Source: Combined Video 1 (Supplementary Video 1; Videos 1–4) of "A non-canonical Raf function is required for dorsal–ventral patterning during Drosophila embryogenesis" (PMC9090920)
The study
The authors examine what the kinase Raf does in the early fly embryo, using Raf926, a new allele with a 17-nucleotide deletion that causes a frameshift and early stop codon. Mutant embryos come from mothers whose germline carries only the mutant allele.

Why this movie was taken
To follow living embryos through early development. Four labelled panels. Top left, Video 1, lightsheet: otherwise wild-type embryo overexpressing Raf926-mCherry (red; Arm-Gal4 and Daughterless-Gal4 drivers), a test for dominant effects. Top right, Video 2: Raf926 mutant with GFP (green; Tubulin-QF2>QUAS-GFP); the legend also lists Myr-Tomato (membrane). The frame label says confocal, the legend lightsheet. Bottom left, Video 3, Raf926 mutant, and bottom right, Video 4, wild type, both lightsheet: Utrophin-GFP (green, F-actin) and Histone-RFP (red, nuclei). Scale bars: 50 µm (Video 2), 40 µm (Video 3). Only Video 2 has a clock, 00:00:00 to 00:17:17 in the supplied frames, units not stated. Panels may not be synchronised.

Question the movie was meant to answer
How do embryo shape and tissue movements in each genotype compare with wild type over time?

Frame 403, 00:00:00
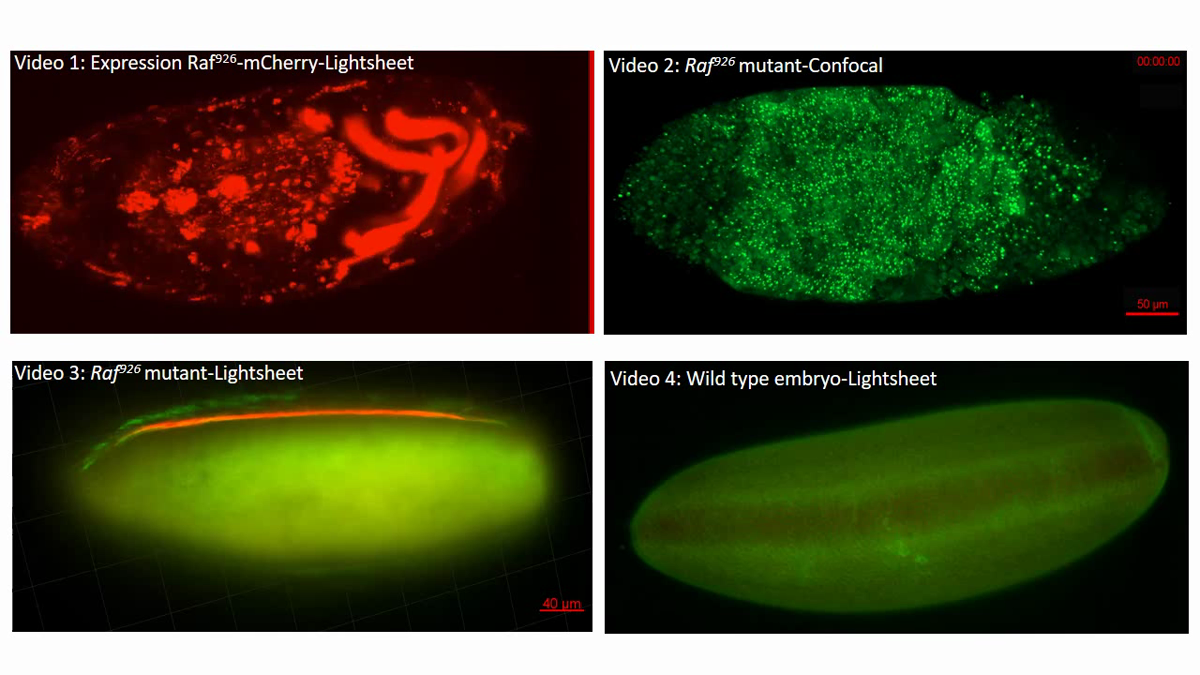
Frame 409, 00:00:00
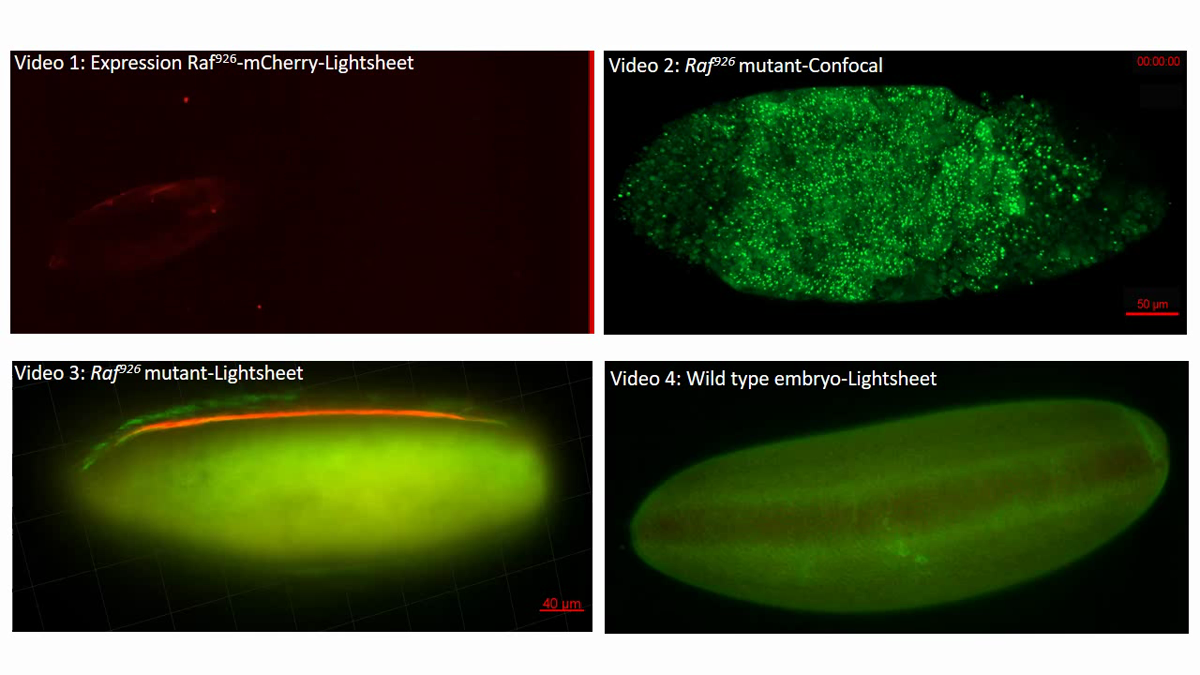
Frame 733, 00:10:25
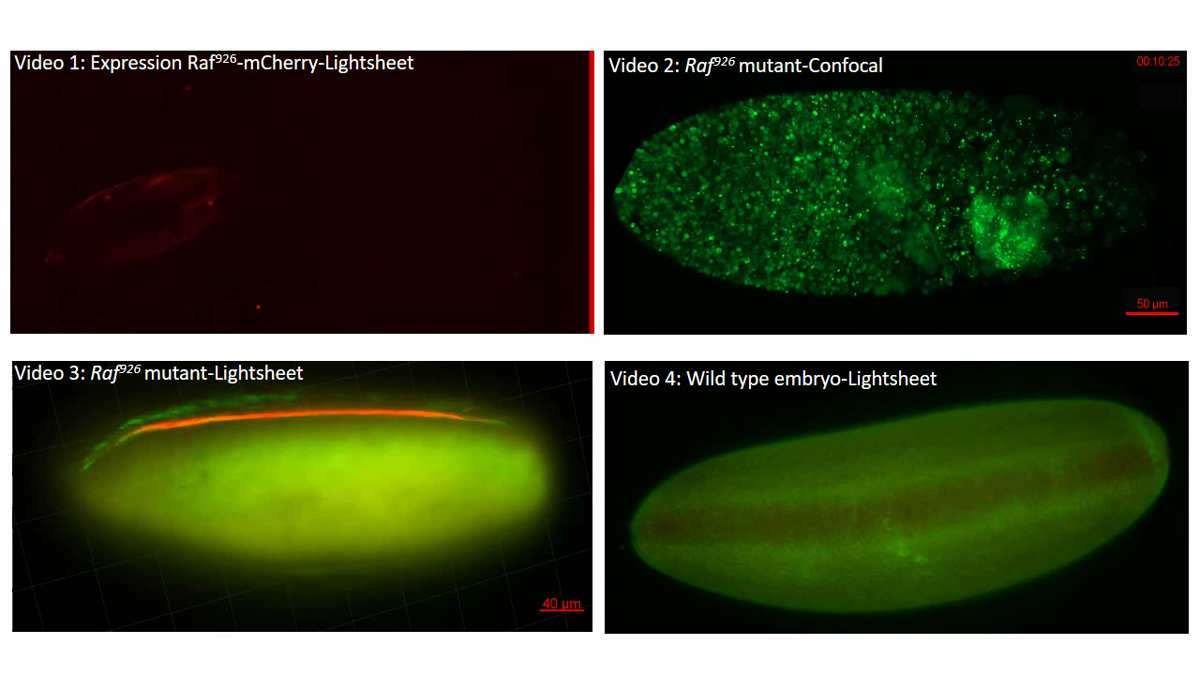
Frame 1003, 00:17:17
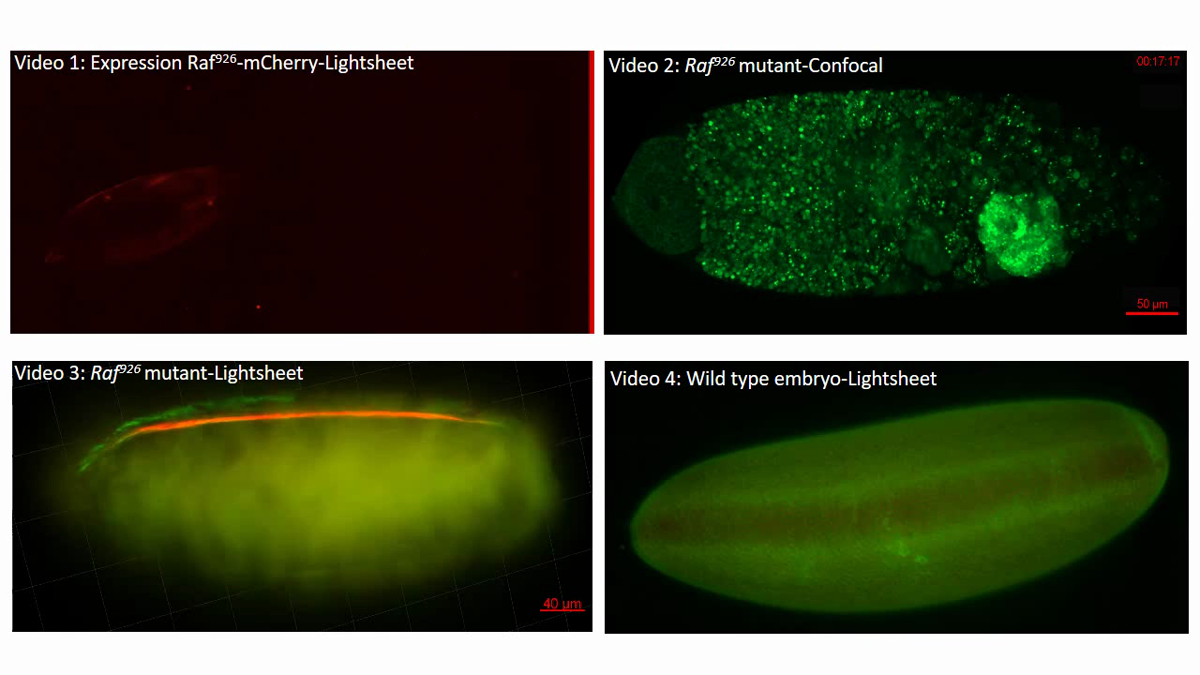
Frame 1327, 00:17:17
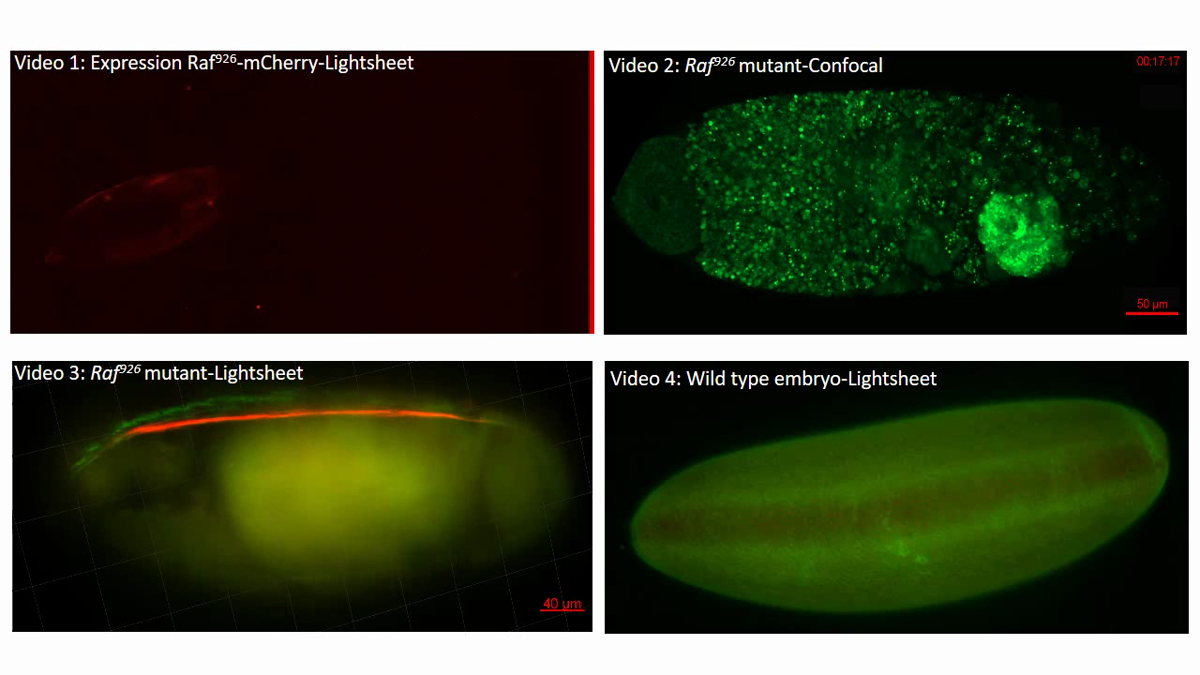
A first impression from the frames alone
A compact, hollow GFP-bright tissue emerges and rounds up while surrounding cells disperse. Seen: no bright clump is evident at frame 662. One is present by 733, then becomes brighter and more compact and shows a dark central hollow, while its neighbours stay loose. It is wider than the 50 µm scale bar, so a simple cluster of pole cells seems unlikely. Inference: some tissue may keep adhesion or polarity without maternal Raf and close into a cyst-like gut, amnioserosa or ectodermal remnant. Dead-cell aggregation or a structure rising into focus could look the same. An organised survivor inside a disintegrating embryo would show which fates do not need Raf.

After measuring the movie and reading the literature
Bright tissue lump persists in crumbling mutant embryo
In the one embryo where it was seen, from a fly mother lacking the signalling protein Raf, a bright lump about 75 micrometres wide with a dark pit comes into view after nearby cells have thinned, and no available test shows whether it is a living cyst, an old tissue fold turning into view or clumped dying cells.

The tests that would settle this cannot be run here: there is no z-stack, no membrane channel, and no marker of fate or death. The cause of the lump and its identity are therefore untested. What follows rests on one embryo.

Embryos without maternal Raf lose ventral and terminal fates, twist, and finally die. The first reader noticed that late in Video 2 a bright, hollow lump appears while its neighbours scatter, and asked whether a tissue survives and closes into a cyst.

The lump is real. It is missing at frame 661, enters faintly from the lower margin at 666-676 and is plain by 691-701. It ends about 75 µm across. Its filtered peak rises from 61 to 205 grey levels while the left half of the embryo hardly changes, so display gain is not the cause. From frame 826 a dark pit stays in place, about half as bright as its rim but four times brighter than the surroundings. A fold or a hollow would look the same.

Three parts of the story do not hold. The neighbours thinned earlier: bright dots at that end halve between 591 and 661, then stay level. The lump rounds only partly and does not compact: its half-maximum area grows from about 2,500 to 4,100 pixels, and its roundness is best at 841-851 and then slips. And a patch lay within about 25 pixels in three earlier images (611-621). That link is weak: a neighbouring body may add to the signal, and the patch disappears for five images before the lump arrives.

The hollow does not clearly repeat. Of three late mutant embryos with this GFP, one shows a lasting pit. In Video 17 a round bright body sits inside a brightfield vesicle, but its centre is darker than its rim in only one of seven frames. In Video 20 cells merge into a patchy net. Other movies are too early or too weak.

My best guess, about 50%, is a remnant of folded epithelium turning into view and rounding as the embryo degenerates. The paper describes segments fusing into sacs, then tissue death. Against this, the lump keeps brightening after it has nearly stopped moving, so a change of view is not enough. Clumped dead cells (27%), a living cyst (10%) and yolk (8%) remain.

The nearest known result is the collapse of EGFR mutant epithelium by waves of cell extrusion. What is left as new is one undescribed lump. The original stack, with its Myr-Tomato channel if recorded, followed back to frame 611, would decide.

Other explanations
(1) Clumping of dead or extruded cells, about 27%. For: GFP cells merge into a network in Video 20 and spheres form in Video 17; frame-to-frame change declines from about 10 (661) to 5 (931), so movement runs down; EGFR mutants shed apoptotic and non-apoptotic cells. Against: neighbours do not visibly stream in, and puncta do not fall while it grows. No death marker. (2) A living, specific tissue closing into a cyst, about 10%. For: persistent pit and rounding. Against: no closed lumen, no polarity or fate marker, pit well above background, hollow seen in 1 of 3 embryos; the paper's introduction lists hindgut and posterior midgut as lost without maternal Raf. (3) Yolk or ejected-yolk vesicle, about 8%. For: yolk autofluorescence and ejection are stated; the Video 17 body sits in a brightfield vesicle. Against: the mass is far brighter than everything near it and granular. (4) Something else, including pole cells, about 5%; not tested. (5) Display scaling or splicing as main cause: rejected.

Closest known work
PMC9090920 (source, opened): same movie; reports sacs, tissue death and yolk ejection, not this mass in the parts read. Nearest other paper, PMC10108703 (opened at passages): EGFR mutant embryos lose epithelial integrity at stage 11 through cascades of apical extrusion of apoptotic and non-apoptotic cells. Same pathway and loss of epithelium; differs in gene, in zygotic loss and ventral epidermis, and no hollow remnant is described in the passages read. PMC6231689 (opened at passages): EGFR represses hid to keep epidermal cells alive; explains death, not the mass. PMC5136136 (not opened; search summary): severe germline-clone embryos lacking chem. Other searches gave no such body. Left as new: one undescribed bright, pitted mass in one embryo.

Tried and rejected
Gain change and saturation (not the cause). Compaction by half-maximum area (area grows). Simultaneous dispersal by puncta count (falls earlier, then level). Repeat of the hollow by radial profile in Video 17 (central dip in 1 of 7 frames). MOESM3-5 as controls (not informative). The scale bar of Combined Video 5 could not be read, so Video 17 sizes stay in pixels. A check crashed after its measurements and before its picture.

